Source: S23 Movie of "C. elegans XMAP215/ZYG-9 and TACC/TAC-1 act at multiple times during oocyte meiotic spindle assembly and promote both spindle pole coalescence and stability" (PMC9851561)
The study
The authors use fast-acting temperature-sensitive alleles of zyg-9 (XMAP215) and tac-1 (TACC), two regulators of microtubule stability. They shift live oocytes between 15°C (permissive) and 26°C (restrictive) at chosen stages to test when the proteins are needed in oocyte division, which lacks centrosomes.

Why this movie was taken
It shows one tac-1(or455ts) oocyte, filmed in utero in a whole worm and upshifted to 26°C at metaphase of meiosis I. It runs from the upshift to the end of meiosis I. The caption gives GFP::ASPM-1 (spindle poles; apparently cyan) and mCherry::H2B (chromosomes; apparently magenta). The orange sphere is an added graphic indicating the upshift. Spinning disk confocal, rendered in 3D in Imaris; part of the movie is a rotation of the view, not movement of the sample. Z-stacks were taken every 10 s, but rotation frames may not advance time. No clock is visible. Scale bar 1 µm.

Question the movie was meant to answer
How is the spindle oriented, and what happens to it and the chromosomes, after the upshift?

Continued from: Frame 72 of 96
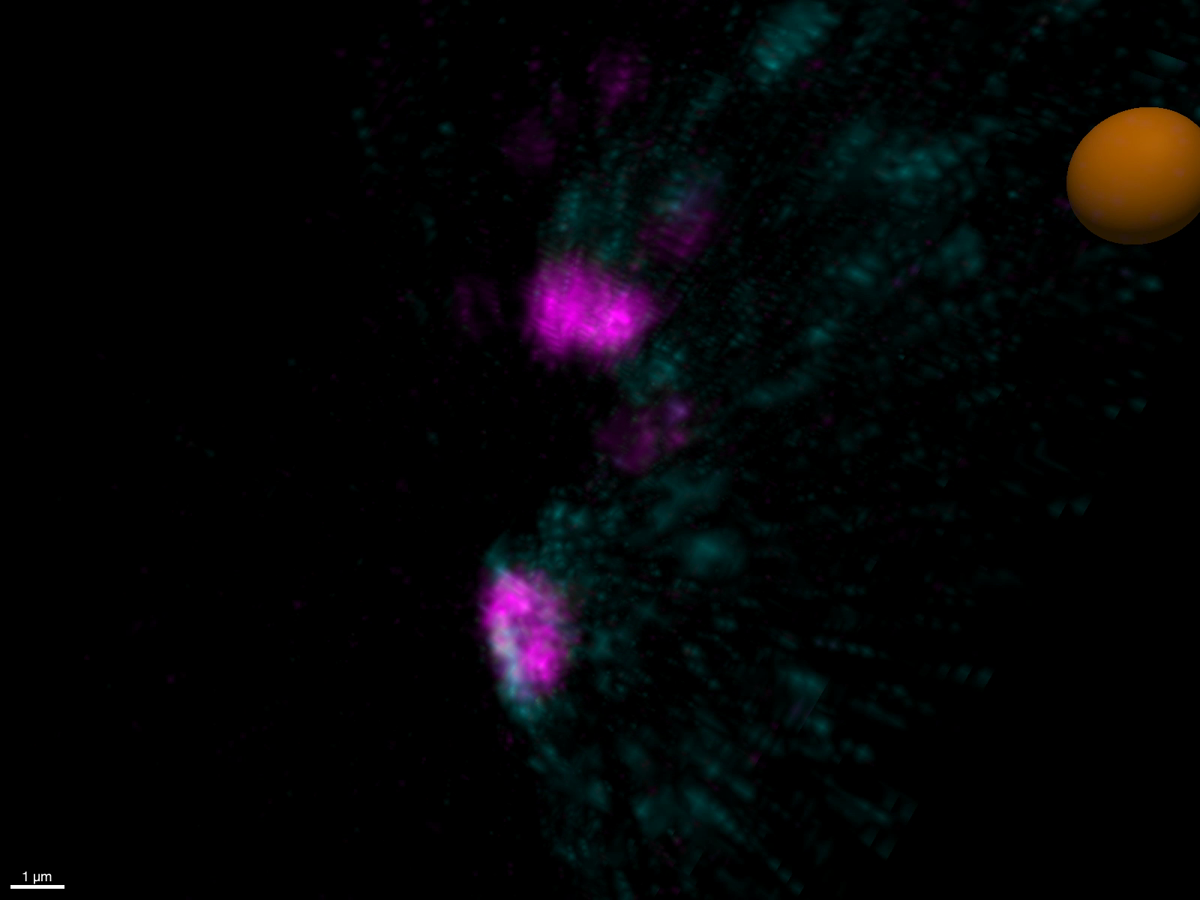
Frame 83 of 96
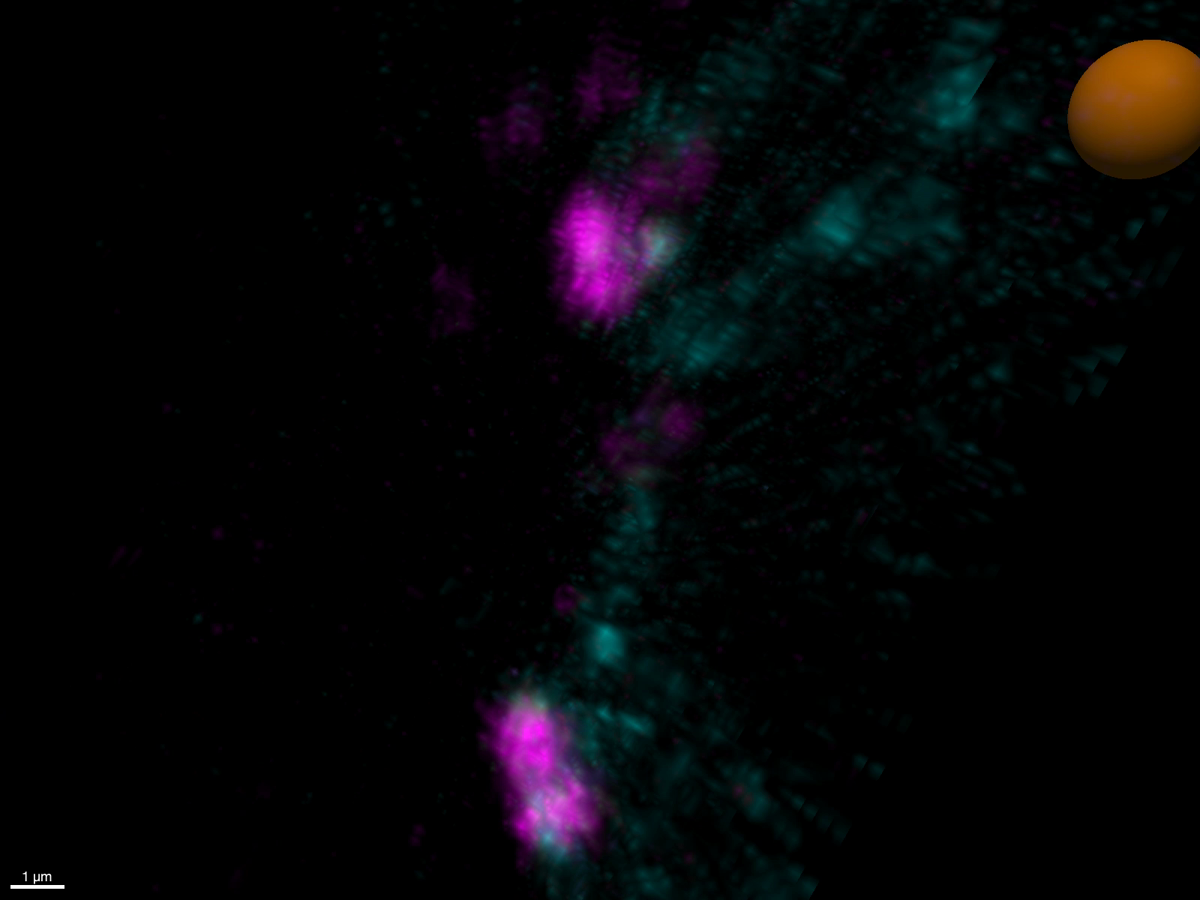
The oocyte is still driving its homolog sets apart: their centres go steadily from about 6 to nearly 10 µm, well beyond the roughly 6 µm that an oocyte without the mutation reaches in the study's 26°C movie. TAC-1 loss after metaphase has not blocked elongation; microtubules between the sets probably still push.

The inward dent at the oocyte edge deepens to about 1.5-2 µm inside the line joining the sets, then eases in the last two frames as the edge moves back outward. If it is a furrow, it is starting to regress rather than cutting off either set. Deep ingressions near the chromosomes also occur in some zyg-9 mutant oocytes, which rarely extrude a polar body (PMC10569601). The segregation axis turns only about 5° and still runs along the edge, and both sets now lie lengthwise along it. Neither set is visibly being pushed out as a polar body, although depth could hide this.

ASPM-1 fades further on the formerly shell-covered set, fitting delayed pole disassembly. A new spot beside the other set could be early meiosis II regrouping of minus ends, or a cytoplasmic patch.

The dim H2B body moves in step with neighbouring nuclei, making lagging chromatin less likely. A tiny H2B speck in the gap remains uncertain.

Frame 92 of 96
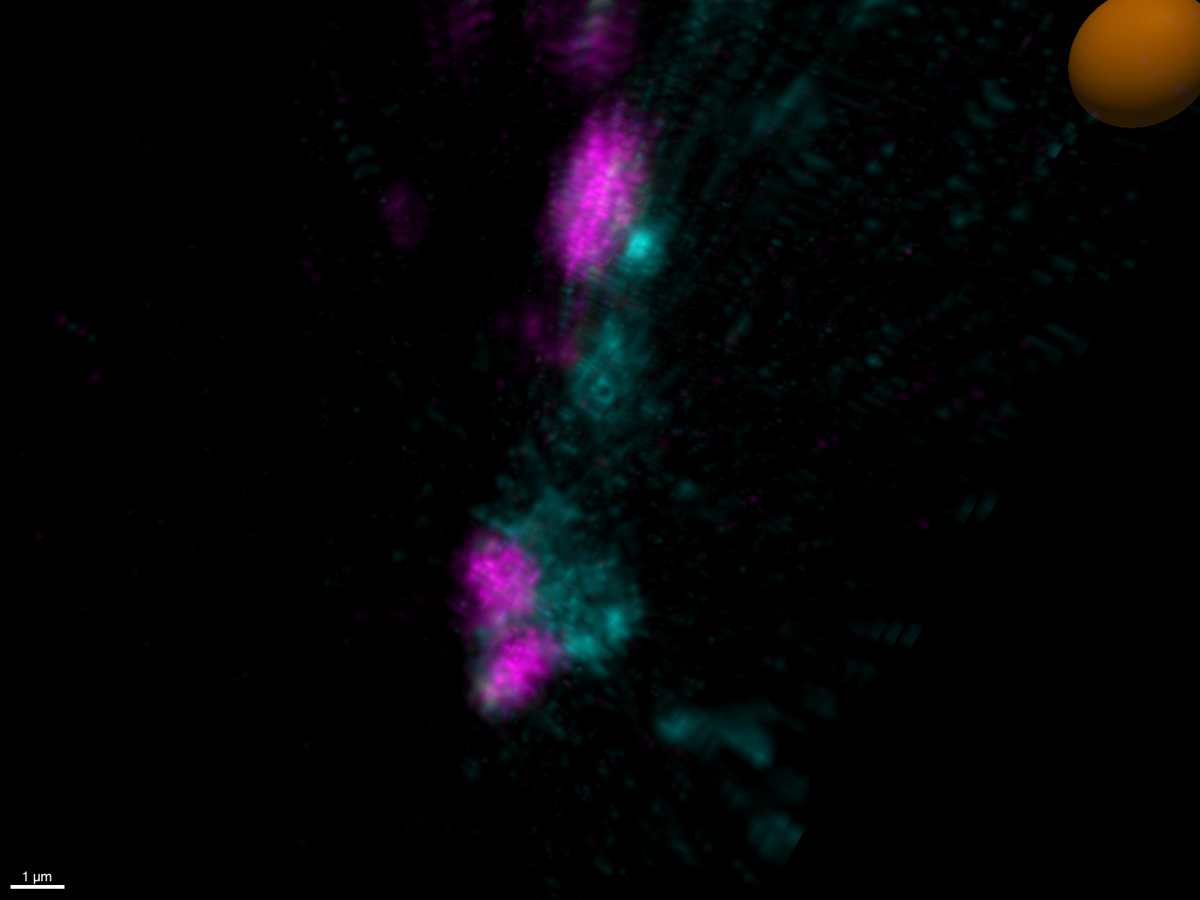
The oocyte is ending anaphase I and probably starting to prepare for meiosis II. Its homolog sets reach a little over 10 µm apart, then come back to about 8 µm, so elongation has stopped and reversed. The push between them may be lost as central microtubules disassemble, although tilt or a change in oocyte shape could also shorten the distance in projection.

The dent between the sets disappears within the first few frames: the cytoplasmic edge returns to the line joining the sets and stays there as they come back together. If this was a polar body furrow, it has regressed without separating either set from the oocyte.

ASPM-1 accumulates next to one set, first near its gap-facing end, then as a speckled cloud about 2 µm wide on its cytoplasm-facing side. This set also loosens into two H2B masses. In wild type, chromosomes kept in the oocyte individualise and gather new microtubules for meiosis II, and this may be the same. The other set stays one compact rod, but its small ASPM-1 focus also brightens, so it may still be in the cytoplasm; no extrusion is visible.

The axis still runs along the presumed oocyte edge. The tiny H2B speck fades from view, leaving no clear lagging chromatin.

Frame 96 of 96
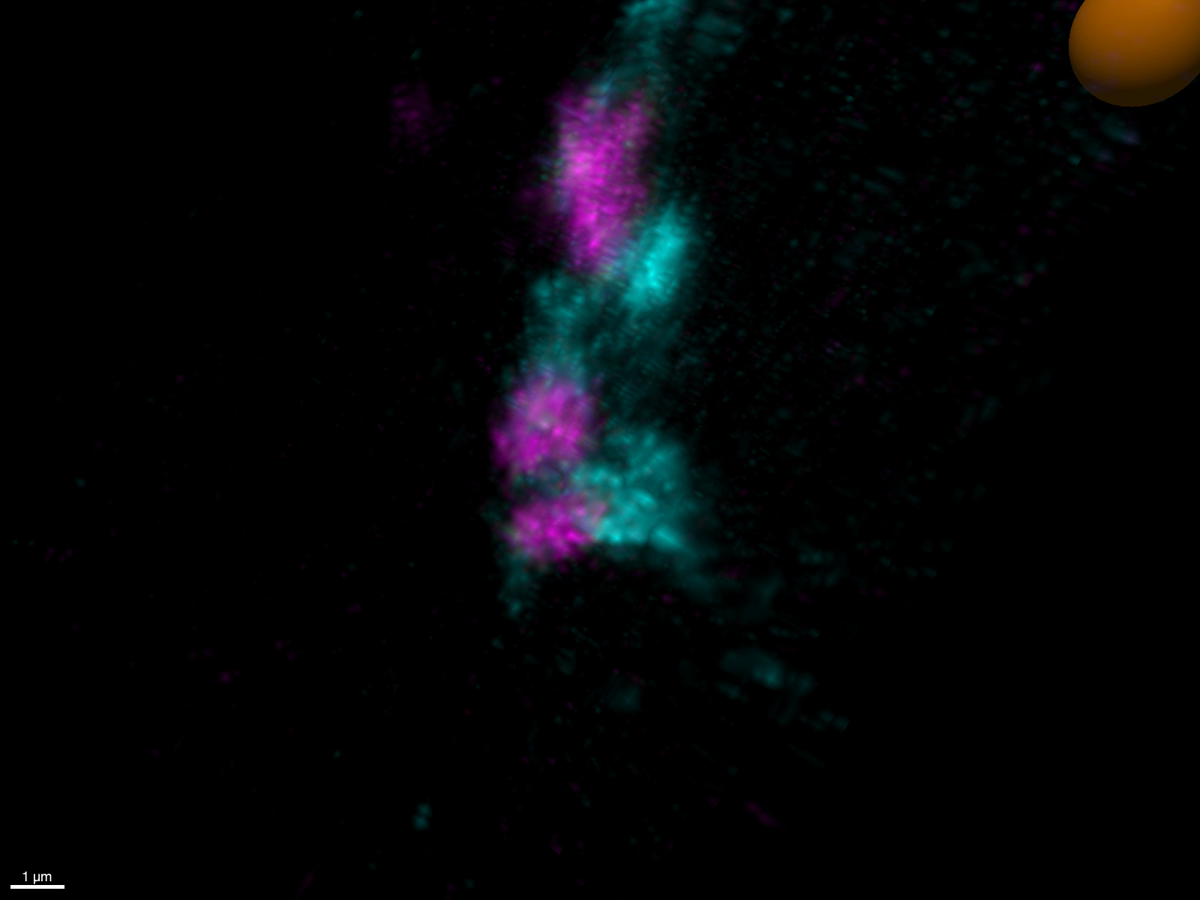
The oocyte is drawing its separated homolog sets back together as it assembles ASPM-1-rich structures beside both. The sets' centres fall steadily from about 8 to 5.5 µm apart, extending the earlier reversal, although a tilt into depth could contribute. ASPM-1 brightens beside the two-mass set, and the small focus near the other grows into a patch about 2 µm long. Fainter signal now bridges the gap, so minus ends from both regions may be joining one network.

This fits meiosis II microtubule assembly capturing both sets. The rod-shaped set also becomes broader and more ragged, which weakens the earlier suggestion that it was the future polar body. With no visible extrusion and an axis still along the presumed oocyte edge, failed polar body formation is likely, though not proven without a membrane marker.

Overall, after the upshift at metaphase, bipolarity and two-way separation survive; orientation and probably extrusion fail, plausibly through TAC-1 loss, though one oocyte cannot establish that.

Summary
The oocyte builds its meiosis I spindle without centrosomes: microtubules gather their minus ends into two poles, marked by ASPM-1, around six bivalents. TAC-1 and its partner ZYG-9 regulate microtubule stability. Frames 1-15 rotate a single time point, so times below count 10 s per frame from frame 15.

After the upshift the six bivalents stayed together between two ASPM-1-rich poles. By frame 41 (about 4 min) the spindle had shortened from about 7 to 5 µm. Homologs separated into two sets around frames 43-46 (about 5 min), and by frame 54 (about 6.5 min) their axis had swung to lie along the presumed oocyte edge. The poles lost ASPM-1 unequally. The oocyte edge dented inward between the sets from about frame 62 (8 min), most deeply at frames 75-81 (10-11 min), and flattened by frames 84-86. The sets reached about 10 µm apart at frame 86 (about 12 min), then drew back to about 5.5 µm by frame 96 (13.5 min), while ASPM-1 accumulated beside both, probably for meiosis II.

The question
The movie answers partly. Chromosome behaviour is clear: the spindle remains bipolar (frames 31-46), and homologs separate into two sets (frames 46-86) with no convincing lagging chromatin. An already built spindle can therefore keep two poles and segregate chromosomes at 26°C in this oocyte. In other work, removing ZYG-9 from spindles arrested at metaphase split their poles within minutes (PMC9757581); no lasting split is seen here.

Orientation looks abnormal. The axis lies oblique to the presumed edge at anaphase onset, then turns by about 25-30° to run nearly parallel to it (frames 46-54), whereas wild-type anaphase spindles stand perpendicular. Neighbouring nuclei turn only about 10° in that time. The edge dents between the sets and recovers without cutting off either one, and both appear to remain in the cytoplasm at frame 96. Without a membrane marker or an angle measured in depth, failed rotation and failed extrusion are likely but unproven, as is their dependence on TAC-1.

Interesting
1. The oocyte edge dents up to about 2 µm inward between the sets and then relaxes (frames 62-86). This may be a polar body furrow that forms across a spindle lying along the surface and regresses. Deep ingressions near the chromosomes occur in some zyg-9 oocytes, which rarely extrude a polar body (PMC10569601). I am fairly sure of the dent, less so that it is a furrow, since a neighbouring cell could press in. Label membrane and myosin.

2. The sets approach each other after separating (frames 86-96), just after the dent disappears. New meiosis II microtubules may capture both because neither was discarded. The study's zyg-9 movie of failed extrusion shows a similar return, from about 6 to 4 µm. I am moderately sure of the approach, as tilt could shorten it, but unsure of the cause. Label tubulin and film through meiosis II.

3. The sets move about 10 µm apart, against about 6 µm in the control movie at 26°C. A spindle lying parallel may meet no cortical barrier, or altered microtubule stability may prolong elongation. The difference is clear but rests on single oocytes. Compare 3D elongation in parallel and perpendicular spindles at both temperatures.

